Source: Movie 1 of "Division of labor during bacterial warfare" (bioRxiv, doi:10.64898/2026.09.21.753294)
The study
The authors use time-lapse microscopy in microfluidic devices, and simulations, to study how single E. coli cells make and release colicin E2, a plasmid-encoded antibacterial toxin controlled by the SOS (DNA damage) response. The colicin operon encodes the toxin, an immunity protein and a lysis protein.

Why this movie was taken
It is part of the basic single-cell description of colicin expression. Strain BZB1011 carries the native pColE2 plasmid and a separate low-copy plasmid with the colicin E2 promoter driving GFP. Green is PcolE2-GFP (promoter activity); magenta is constitutively expressed BFP, marking cells. Cells grow in single file in a row of parallel mother machine trenches (25 µm long, 1.5 µm wide and high), fed with flowing rich defined medium plus glucose at 37 °C. No sensitive competitor strain or DNA-damaging drug is described for this movie. Frames are 3 min apart; the printed clock runs from 0 to 435 min. Scale bar 10 µm. The frames do not label which trench end is open.

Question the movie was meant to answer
How does colicin promoter activity behave in individual cells over time, and how does it relate to each cell's growth and fate?

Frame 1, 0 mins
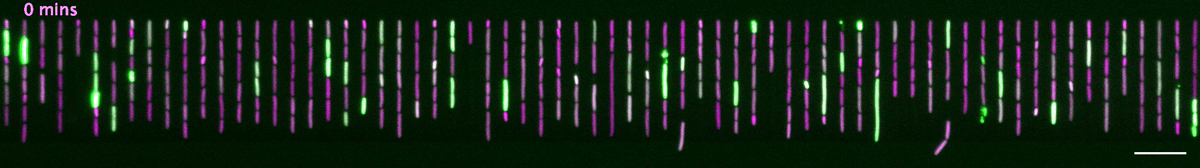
These E. coli carry a costly weapon that most of them keep switched off. On pColE2, LexA represses the operon for colicin E2 (a DNase), its immunity protein and the lysis protein. From other work, DNA damage makes RecA filaments form on single-stranded DNA, LexA then cleaves itself, and the operon opens; immunity protein guards the producer's DNA, but release through the lysis protein normally kills it. The PcolE2-GFP reporter shows promoter firing, not toxin or lysis directly, and because GFP is usually stable, its brightness also reflects past activity. The movie asks whether firing cells recover, stop growing or lyse.

At time zero, the population is already split: most cells show BFP with weak GFP, while scattered cells are intensely GFP-bright. With no drug described, these probably reflect spontaneous SOS events. Very bright cells sit directly against dim ones in the same file, so firing looks cell-autonomous rather than trench-wide. Dim cells also vary, suggesting graded basal activity or GFP inherited from earlier firing. Some bright cells are long, one about half a trench, consistent with SOS-blocked division, although a hidden septum is possible. Two cells protrude from the same end of the trenches, probably the open end. One frame cannot reveal growth or fate.

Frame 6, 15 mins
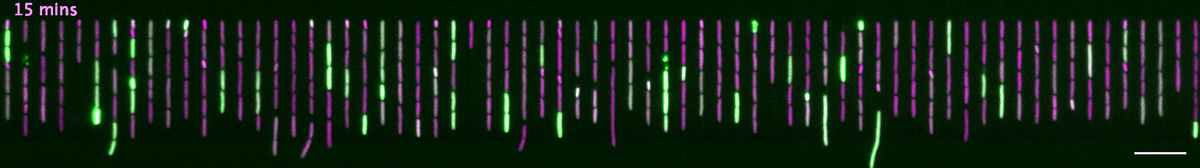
One strongly firing cell pays the final cost. Near the closed end of the second trench, an intensely GFP-bright cell breaks down between 0 and 3 min into fragments and a rounded remnant. The remnant is gone by 9 min, leaving only faint puncta. Such abrupt loss of cytoplasmic GFP means the envelope failed, probably through the lysis protein, which would also release colicin. Its neighbours stay intact, consistent with immunity, though 12 min is a short test.

Strong firing does not mean immediate lysis: an equally bright, wide cell a few trenches away persists throughout, and the long GFP-bright cell keeps elongating until it slides out. Meanwhile, several initially dim cells brighten over 6–15 min, so new firing is under way; GFP maturation implies their promoters opened earlier. Cells leaving from one end confirm it is open. Some bright debris seen at time zero probably marks earlier lysis.

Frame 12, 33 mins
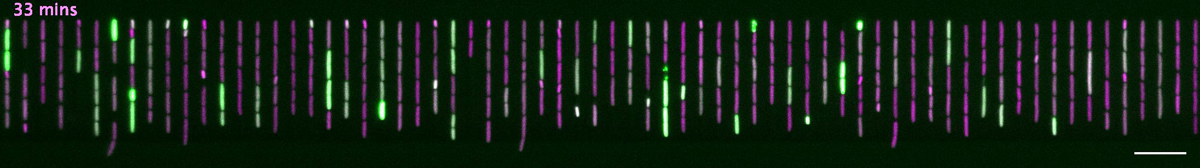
Firing takes several courses here. In the seventh trench, the cell at the closed end ramps from moderate to intense GFP over these 18 min while its file-mates stay dim, supporting cell-autonomous induction; a cell midway along another trench brightens and widens similarly.

Strong firing does not always block division. One intensely bright cell lengthens and forms a clear central cleft by 30 min, consistent with septation, so SOS inhibition was probably incomplete or wearing off. Some moderately GFP-bright cells grow paler as they grow, suggesting that stable GFP is diluted after promoter activity falls. By contrast, a compact cell bright in both GFP and BFP hardly elongates while growing neighbours push it outward, so it is probably arrested or a minicell retaining undiluted protein.

The wide bright cell noted earlier disappears between 18 and 21 min near the open end, leaving lysis and washout indistinguishable. Two long GFP-bright cells, already protruding into the flow, were probably washed out.

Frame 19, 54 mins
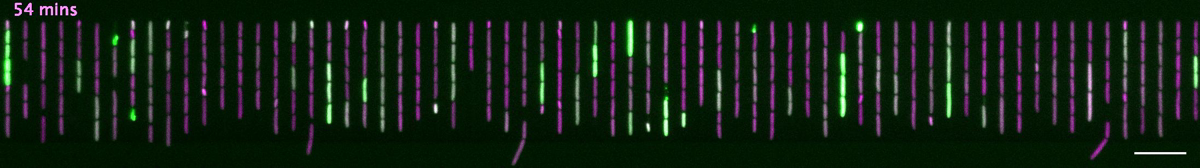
Firing now runs through to lysis in a cell followed from its ramp. The cell at the closed end of the seventh trench stays intensely GFP-bright through 45 min, is misshapen and shrunken by 48 min, and is a small remnant by 54 min. Washout cannot explain a collapse there, so its envelope failed, probably through the lysis protein, roughly 30 min after it began brightening. In the next trench, a long bright producer leaves the open end between 39 and 42 min, its fate unresolved, while the compact, wide bright cell just inward of it, which had stopped elongating, loses GFP and shrinks to a remnant over 51–57 min. A short, non-growing bright cell at another closed end fades almost completely between 42 and 51 min without leaving fragments, so arrested producers can also fail late. Dim file-mates survive these losses, as immunity would predict.

Division does not rule out strong firing: in another trench, a bright cell keeps elongating as its GFP rises, and has a clear central cleft by 48 min. Both halves are gone at 54 min, but beside the open end washout remains possible, as it does for another wide bright cell lost by 48 min.

Meanwhile, several cells ramp up, including one at a closed end, so firing remains asynchronous. The first trench's bright cells remain intact, so delays to lysis probably vary.

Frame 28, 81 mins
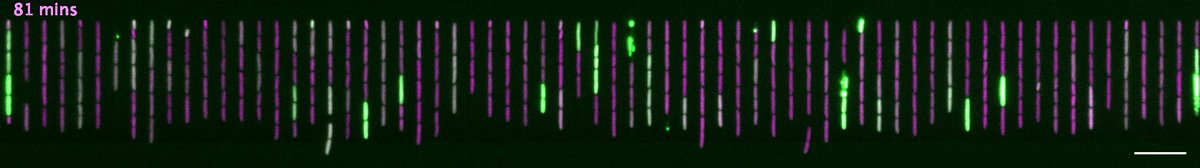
Firing now shows both its onset and its end. In two files with one quiet trench between them, one dim cell ramps to intense GFP between 54 and 63 min and another between about 63 and 72 min. Their promoters therefore opened asynchronously, and slightly earlier than GFP appears. Both keep elongating without a visible septum through 81 min, and the later one widens, consistent with SOS-blocked division. Touching file-mates stay dim.

Three further cells complete firing by lysis. The closed-end cell noted as ramping stays whole through 75 min, is misshapen by 78 min and fragments by 81 min. In another file, one bright cell breaks into rounded pieces over the same period, while a bright cell further outward, perhaps its sister, remains intact. At the edge of the field, the outer of two intensely bright touching cells, probably sisters, is whole at 78 min and ragged by 81 while the inner holds. Similar expression therefore does not synchronise envelope failure; lysis-protein accumulation or envelope strength probably differs.

Other fates remain: a long, bright cell slides out intact at 66 min, so growth can remove producers before lysis is seen. The first trench's bright cells still persist.

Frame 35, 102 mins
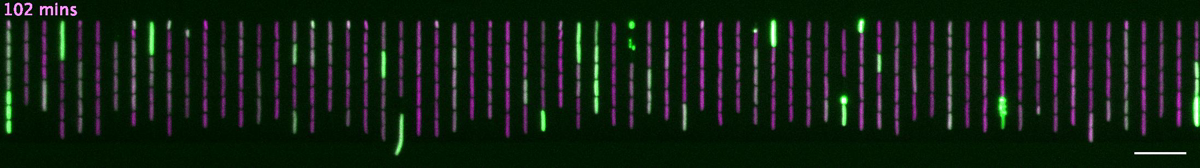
The SOS-controlled promoter is opening in a fresh set of cells while earlier producers reach different ends. Closed-end cells in the fourth and ninth trenches ramp from dim to intense GFP, mostly over 81–96 min, and lengthen without a visible septum, consistent with SOS-blocked division. Mid-file cells in two other trenches brighten by 102 min beside dim neighbours, so firing remains local to individual cells.

A widened producer, probably the one noted earlier, stays whole through 96 min, turns ragged by 99 and is fragments by 102. Its pieces remain in the trench, so this is lysis, probably roughly half an hour after its ramp.

By contrast, an intensely bright filament lengthens by about a third over 81–96 min, then slides into the flow intact. Early firing evidently need not stop biomass growth. One of two touching bright cells, probably sisters, vanishes at the open end by 84 min and the other by 96, leaving lysis or washout unresolved. The first trench's bright file persists, with several short cells suggesting continued division.

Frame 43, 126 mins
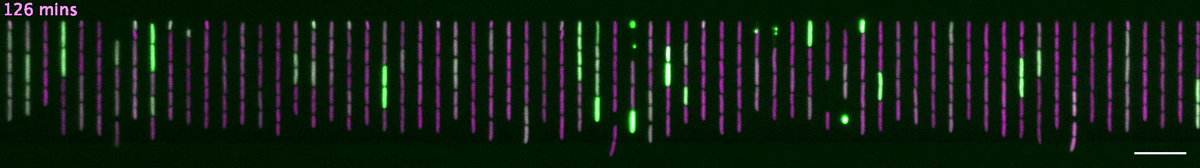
Related producers now diverge between recovery and renewed firing. In one file of GFP-bright cells, probably relatives, the inner members divide and grow paler, consistent with dilution after promoter activity falls, while one cell among them brightens and widens. In the adjacent file, a long, moderately bright producer resolves into several shorter, dimmer cells, so firing can be survived when expression stays moderate. The first trench's long-lasting bright cells were pushed out one after another, apparently whole, by 123 min, leaving a paler file.

New firing is steep: a dim cell near the open end becomes intensely GFP-bright and widens over 105–123 min. Two trenches along, one cell ramps by 111 min and its inward neighbour about 12 min later; shared inherited damage is possible, but their lineage is unclear.

Elsewhere, a wide closed-end producer is whole at 117 min and fragmented by 123, which indicates lysis. The fourth trench's producer now appears to be dividing, so any SOS division block there was temporary.

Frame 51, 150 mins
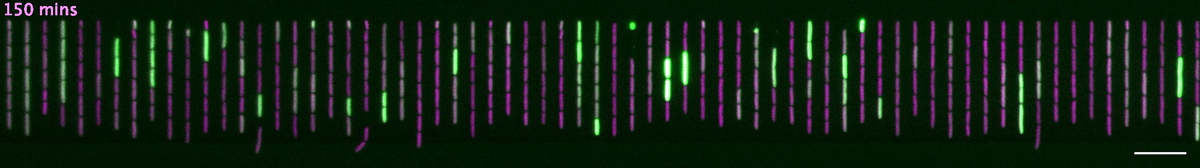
Strong producers now separate by whether they keep growing. The two touching producers that fired in succession around 111–123 min remain extremely GFP-bright and wide but scarcely elongate through 150 min. They are probably growth-arrested, yet their envelopes hold, so even very strong expression leaves a variable delay before lysis. In the adjacent file, a cell that begins ramping by 129 min becomes intense while still lengthening, and a moderately bright file-mate splits into two by 147 min, before both daughters leave the open end.

Division also rescues some strongly bright cells from filamentation: a long producer elsewhere is clearly segmented by 147 min, and its outer part is gone by 150. The fourth trench's producers grow shorter and paler, consistent with continued recovery and GFP dilution.

The wide producer that ramped from 105 min vanishes between 135 and 138 min, but its open-end position leaves lysis or washout unresolved. New firing continues asynchronously, including a steep ramp near the last trench over about 132–144 min.

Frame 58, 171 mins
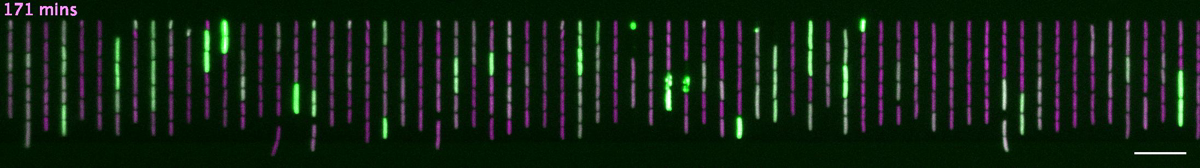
Lysis does not follow the order of firing. Of the two touching, growth-arrested producers, the inward cell, which ramped about 12 min later, is whole at 156 min and lumpy by 162, while its earlier-firing partner is largely intact at 171, about an hour after induction. Lysis timing therefore probably also depends on how much lysis protein accumulates or how well each envelope resists it. In the adjacent file, the long producer that ramped from about 129 min collapses over the same 6 min, then loses GFP more slowly through 171, so its ruptured envelope seems to leak contents rather than empty at once. Touching dim cells stay intact.

New firing continues. Two moderately bright neighbours, probably sisters, brighten together by 156 min, suggesting inherited damage or shared SOS state; the outer is gone by 162, probably washed out, and the inner becomes intense and wide. Closed-end and mid-file cells elsewhere also ramp and widen. The producer near the last trench has lengthened by about a third and is cleft across its middle by 162, so strong expression there still permits both growth and septation.

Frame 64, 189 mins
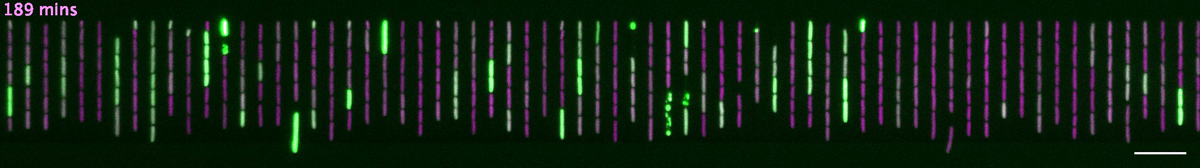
Division and lysis now split apart even within one strongly induced unit. A wide closed-end producer resolves into two parts, probably sisters, by 180 min; the outer breaks down over 183–186 while the inner stays whole at 189. Envelope failure is evidently decided cell by cell, even when expression histories are probably shared.

The earlier-firing, growth-arrested partner finally fails too, turning lumpy by 174 min and into a chain of rounded pieces by 177, a little over an hour after its ramp.

By contrast, an intensely GFP-bright, wide cell lengthens by about a quarter without a visible septum, then slides out intact at 189. The producer near the last trench, already cleft, loses its outer half between 177 and 180, so a daughter completes division and leaves; that half had itself become cleft by 174, so strong firing has not stopped the division cycle here.

New firing is scattered: a closed-end cell ramps over 171–180, and one mid-file cell goes from faint to intense over about 180–189, beside dim neighbours.

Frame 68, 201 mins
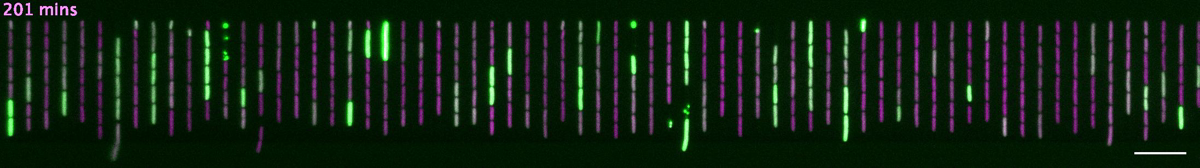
Shared history does not protect the surviving sister: the inner half of the closed-end pair fails between 189 and 192 min, collapsing to a remnant and then to rounded pieces by 195, about 9 min after its partner began to fail. Envelope failure was therefore offset rather than independent, consistent with the pair having inherited similar SOS states and probably similar lysis-protein loads.

Other strong producers keep growing. The wide closed-end cell several trenches away lengthens by about a sixth without a clear septum. A mid-file producer lengthens by about a fifth and is cleft across its middle by 195, so strong firing has not blocked its septation. Near the last trench, a bright producer again loses its outer half, by 195 min, which suggests a second completed division and washout of the daughter. Another leaves the open end apparently intact by 201.

New firing appears in at least three files, including a cell beside the wide closed-end producer's trench that goes from pale to intense over about 189–198 min. Lysis debris still lies between intact cells.

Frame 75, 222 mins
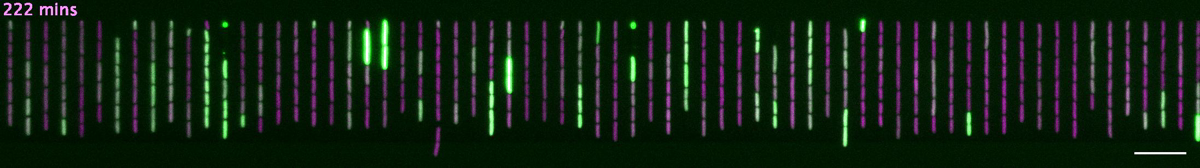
Growth, not lysis, removes most strong producers over this interval: I see no clear new envelope failure. In the first trench, two intensely GFP-bright touching cells, probably sisters, leave the open end one after the other. The inner lengthens before it goes between 216 and 219 min, so strong firing has not halted its growth. In the fourth trench, a moderately bright producer divides and keeps a shorter, paler inner daughter, consistent with GFP dilution as firing wanes.

The two wide closed-end producers in adjacent trenches stay intact and lengthen by about a quarter to a third, so lysis can lag well behind strong expression. One of them is cleft across its middle by 216, so septation has resumed there despite intense GFP. A mid-file cell beyond them goes from moderately to intensely bright while elongating and widening.

In the file where both sisters lysed, the outer debris largely clears while a rounded remnant stays at the closed end, and several surviving cells brighten together from about 204 min. Shared ancestry could explain this; so could released colicin E2 causing slight DNA damage despite immunity, since self-induction of this toxin has been reported (Pugsley 1983, listed in PMC4353708), but the movie cannot separate them.

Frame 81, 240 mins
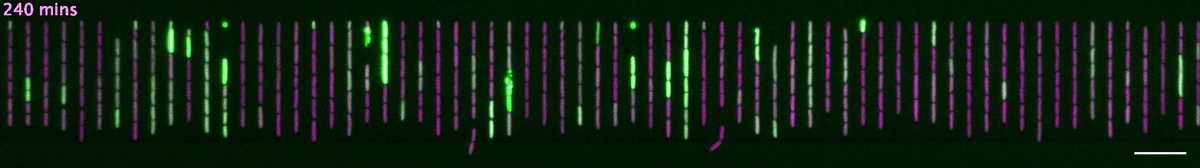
Lysis returns, and it separates the two wide closed-end producers. One is whole at 225 min, turns uneven by 228 and collapses to a lumpy remnant by 231; a faint GFP trail beside the remnant then fades, suggesting that residual cytoplasm leaks after rupture. Its dim neighbour, directly outward, keeps elongating and divides by about 237, so exposure to whatever was released, probably including colicin, neither kills it nor stops division, as immunity predicts. The other producer lengthens by about another quarter and, beyond its first cleft, gains two more by 234–240, so it is becoming three or four cells despite intense expression.

The mid-file producer that brightened before 222 gains a waist by 237 and is granular fragments by 240. A late septum, if that is what the waist is, did not save it.

New firing starts in closed-end cells of two adjacent trenches, a few minutes apart, and in a lengthening cell near the last trench. Two touching mid-file cells, possibly sisters, brighten in close succession.

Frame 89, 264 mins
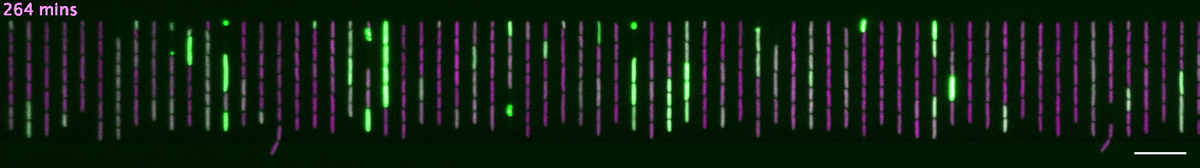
Two closed-end producers that began firing a few minutes apart now diverge. One stays whole through 249 min, turns ragged by 252 and is fragments by 255, within about half an hour of its ramp. The other, in the next trench, lengthens by about 40% and stays intact. The wide closed-end producer that outlived its neighbour also lengthens by about 40% and is four distinct compartments by 246, probably all its daughters, so even intense expression need not block septation. Another bright cell grows out intact around 252.

Firing also starts in both files that lost a producer shortly before 240. In one, the cell nearest the open end goes from pale to intense over 252–261 min while the two cells between it and the debris stay dim; in the other, the closed-end cell brightens by 261. Released colicin or shared ancestry could contribute, but the skipped cells argue against simple spread. A steep mid-file ramp elsewhere (243–261 min), with no lysis seen nearby, suggests spontaneous SOS induction is enough.

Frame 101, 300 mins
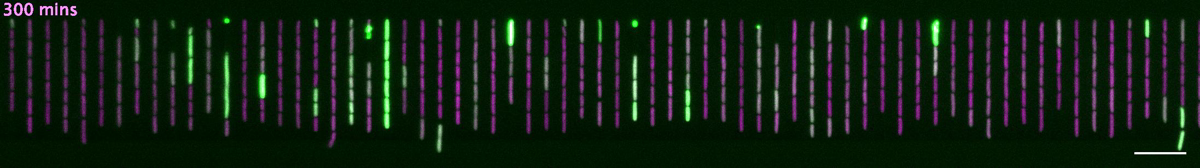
Closed-end producers now show recovery across generations. The long-surviving wide closed-end producer has become a file of separate, intensely GFP-bright cells, all probably its descendants; they become narrower and slightly paler by 300, consistent with restored division and dilution of stable GFP. The producer beside the one that lysed around 255 lengthens and is segmented by 276. Elsewhere, a mid-file cell brightens over 270–282 and splits by 294, so moderate firing and division can follow within half an hour.

Others continue toward lysis. The mid-file cell from the 243–261 ramp stays whole through 276, is a lumpy remnant by 282, and is pushed out by growing inward neighbours by 300. A widened closed-end producer turns uneven between 294 and 300, probably beginning to fail.

One filament instead lengthens by about 60% without a clear septum, showing that growth and division can uncouple. Two intense open-end cells vanish after 276 and 291, their fate unresolved. New ramps continue, one from about 288 beside dim file-mates.

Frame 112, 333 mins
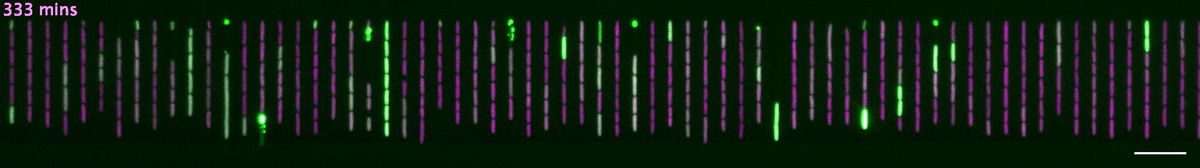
The SOS response now gives two contrasting outcomes in nearby files. In one, an elongated cell with a central cleft goes from pale to bright over 306–312 min; its two halves, probably sisters, brighten in step, widen and lengthen by about a quarter before the outer leaves between 327 and 330, fate unresolved. At the closed end of the same file, a short bright cell that had barely grown since the start dims sharply over 315–321, leaving a faint ghost, so a long-arrested producer probably loses its envelope without fragmenting. Two trenches along, a cell that starts together with the halves levels off at lower GFP, grows and splits by about 330, as expected if SOS is brief.

Three strong producers lyse. The uneven closed-end cell is a remnant by 306, confirming that it was failing; another closed-end cell and a wide mid-file cell that had nearly stopped elongating both break up around 318–321. Beside the first, the already pale neighbour becomes intense by 333. Released colicin or shared ancestry could explain this, but a cell in the adjacent, walled-off trench ramps too.

One whole file slides out over 303–315, leaving a single bright producer lodged near the open end: loss without lysis. The long filament sheds its outer end around 318–327 and pales, suggesting waning expression and resumed division.

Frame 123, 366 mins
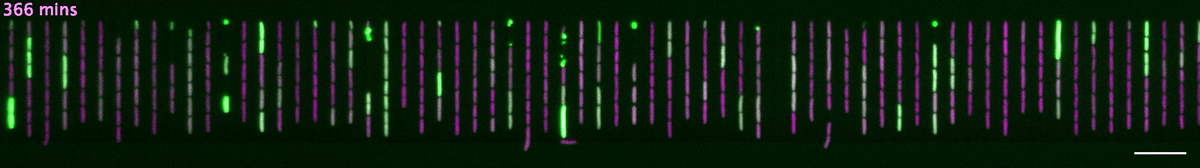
Moderate producers keep recovering, but recovery does not prevent a later SOS episode. The long filament sheds its outer end and is resolved into short cells by 345–348 min, so septation has resumed; then one of those cells ramps to intense GFP by 360 and widens by 366. The bright closed-end producer near the last trench becomes several narrower, paler cells, consistent with division and GFP dilution.

A wide producer nearer the middle of the row lengthens and stays whole through 354, then is rounded fragments by 360, which indicates lysis. A cell further out in its file is already bright at 354, so colicin from that lysis cannot have triggered it.

Three of the first four trenches gain new producers, starting around 348–360 min while the third stays dim. The first widens and becomes intense, whereas the second's splits by 366 despite firing.

One trench is left empty when its only cell, a bright producer, leaves by 339. Another wide open-end producer is gone by 345, fate unresolved.

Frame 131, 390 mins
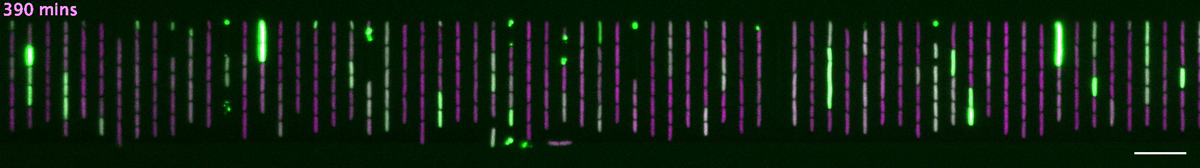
Division and renewed firing now sort related producers. In the second trench's bright file, the innermost cell goes from moderate to intense GFP and widens by about 375 min, while its outer relatives stay narrow, divide and pale, so their SOS states have diverged despite probable shared ancestry. The first trench's wide producer does complete division; its outer half leaves by 375 and the inner by 387, fates unresolved.

Two strong producers lyse almost together in separate files: a mid-file cell is whole at 378 and puncta by 381, while a long open-end producer turns uneven at 381 and is fragments by 387, some then carried into the flow. Fragments make this lysis rather than intact washout. Their inward, paler neighbours survive.

Elsewhere, a pale filament becomes intense over about 369–378 and keeps lengthening, by about a quarter, without a clear septum. Another cell ramps similarly near an open end. Two wide closed-end producers stay whole and lengthen, so their envelopes still hold and growth continues.

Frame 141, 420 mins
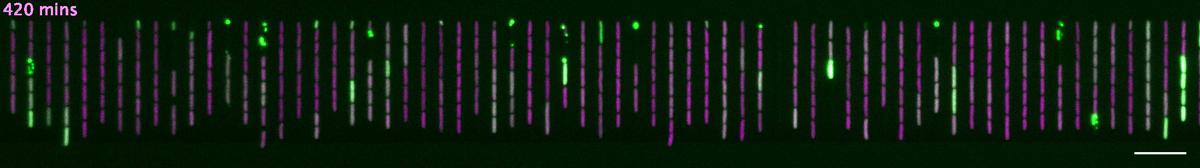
Envelope failure catches up with the widest producers. Of the two closed-end cells that were still whole and lengthening at 390 min, one is a ragged remnant by 396, with a faint GFP trail beside it that then fades, so cytoplasm probably leaks after rupture. The other stays whole through 399 and is fragments by 405. Prolonged growth therefore only delayed lysis there. The second trench's diverging innermost cell also breaks up by 405, while its paler, narrower relatives survive. A mid-file producer widens and is carried outward intact, then fragments between 411 and 414 near the open end.

The bright filament finally divides, unequally. A cleft near its inner end deepens over 390–396 and cuts off a short inner cell, which then widens and intensifies from about 411, while its long outer sister keeps growing and slides out whole over 411–417. Products of one SOS episode can therefore still diverge.

In the last trench, adjacent cells, perhaps relatives, brighten together. Elsewhere, a cell touching old lysis debris becomes intense by 420; released colicin is possible, but spontaneous induction fits equally well.

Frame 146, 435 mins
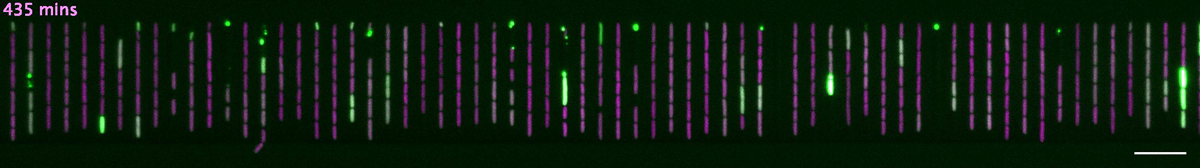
Firing again ends in exit, recovery or arrest, and I see no clear new lysis. Of two touching producers, probably sisters, the outer goes from bright to intense GFP and lengthens without a visible septum, then leaves the open end between 432 and 435 min, its fate unresolved. The inner divides by 429 and its daughters grow paler, as expected if its SOS response is waning.

In the next trench, the whole remaining file of pale survivors is lost between 423 and 426 min, leaving only the old lysis remnant at the closed end. They were intact and dim just before, so this is washout, made easier because the lysed cell left a gap behind them.

Growth differs among the strongest producers: one wide mid-file cell barely elongates but stays intact, probably arrested, whereas the intense cell touching old debris lengthens by about a quarter and has not lysed. In the last trench, the innermost cell widens and intensifies while its outer relatives stay narrow. A cell near an open end ramps within about 9 min, so new firing continues to the end.

Across the movie, promoter firing is asynchronous: moderate producers mostly divide and dilute their GFP, while the brightest mostly lyse after a delay or leave the open end first.

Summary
Most pColE2-bearing E. coli keep the colicin promoter nearly silent while a scattered minority fire. From other work, DNA damage makes RecA trigger LexA self-cleavage, opening the operon for toxin, immunity protein and lysis protein. Producers are already bright at 0 min, and new ramps, typically 10–20 min long, appear until 435 min beside dim file-mates, so induction is asynchronous and largely cell-autonomous. With no drug described, its source is probably spontaneous damage.

Producers then diverge. At least 26 collapse within 3–6 min (for example 0–3, 45–54, 78–102, 225–231, 396–405 min). In 23 whose ramp was visible, lysis came 24–69 min after strong GFP appeared, median 33 min. Others divide and pale as stable GFP dilutes (102–126, 264–300, 333–348 min), and a few later fire again. Many leave the open end with their fates unseen, and two files are swept out whole (303–315, 423–426 min). Neighbours usually survive a lysis, as immunity predicts.

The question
The movie answers partly. It shows clearly that promoter activity comes in sporadic single-cell episodes: bright cells lie beside dim ones at 0, 102, 201, 300 and 435 min, and different cells are bright each time. How strongly a cell fires predicts much of its fate. Display GFP clips in the brightest cells, but summed across the trench width (which also rises as cells widen) it reached a higher peak in every lysing cell measured than in nearly all producers that divided and paled. Of cells reaching the lysing range, most lysed, about nine left unseen, two were still intact at 435 min, and only two files held dividing survivors (48–54 and 189–252 min). This fits commitment above a high expression level. Growth is less decisive: some very bright cells nearly stopped elongating (126–150 min), others kept lengthening until lysis (366–405 min). Stable GFP blurs when firing stops, washout hides many endings, and toxin release is inferred, not seen.

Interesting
Probable sisters at one closed end lysed about 9 min apart (183–192 min), while two touching producers lysed out of firing order (156–177 min). Inherited lysis-protein load may set timing, with envelope strength adding noise; in earlier work, release depended on lysis-gene expression rather than a colicin level (PMC4353708). Confidence is moderate to low; tagging the lysis protein and comparing sister with unrelated pairs would test this.

A wide, intense closed-end producer reached the brightness of lysing cells, outlived its neighbour, divided from about 216 min and probably founded a bright file (189–300 min). It may have kept lysis protein below a threshold. Survival is fairly certain, the mechanism is not; an unstable reporter, a SulA reporter and lysis-gene deletion would help.

Cells often began firing in files that had just lost a producer (201–222, 240–264, 321–333 min). In the hour after a lysis, firing starts in the same file were about 2.5 times the average (14, against about 5 expected), with no rise in adjacent trenches. Released colicin might slightly damage immune cells, but these files also tended to fire more at other times, so shared ancestry fits too, and the cells touching debris were often skipped. Confidence is low; compare firing rates after lysis with nuclease-dead colicin or a receptor (BtuB) mutant.

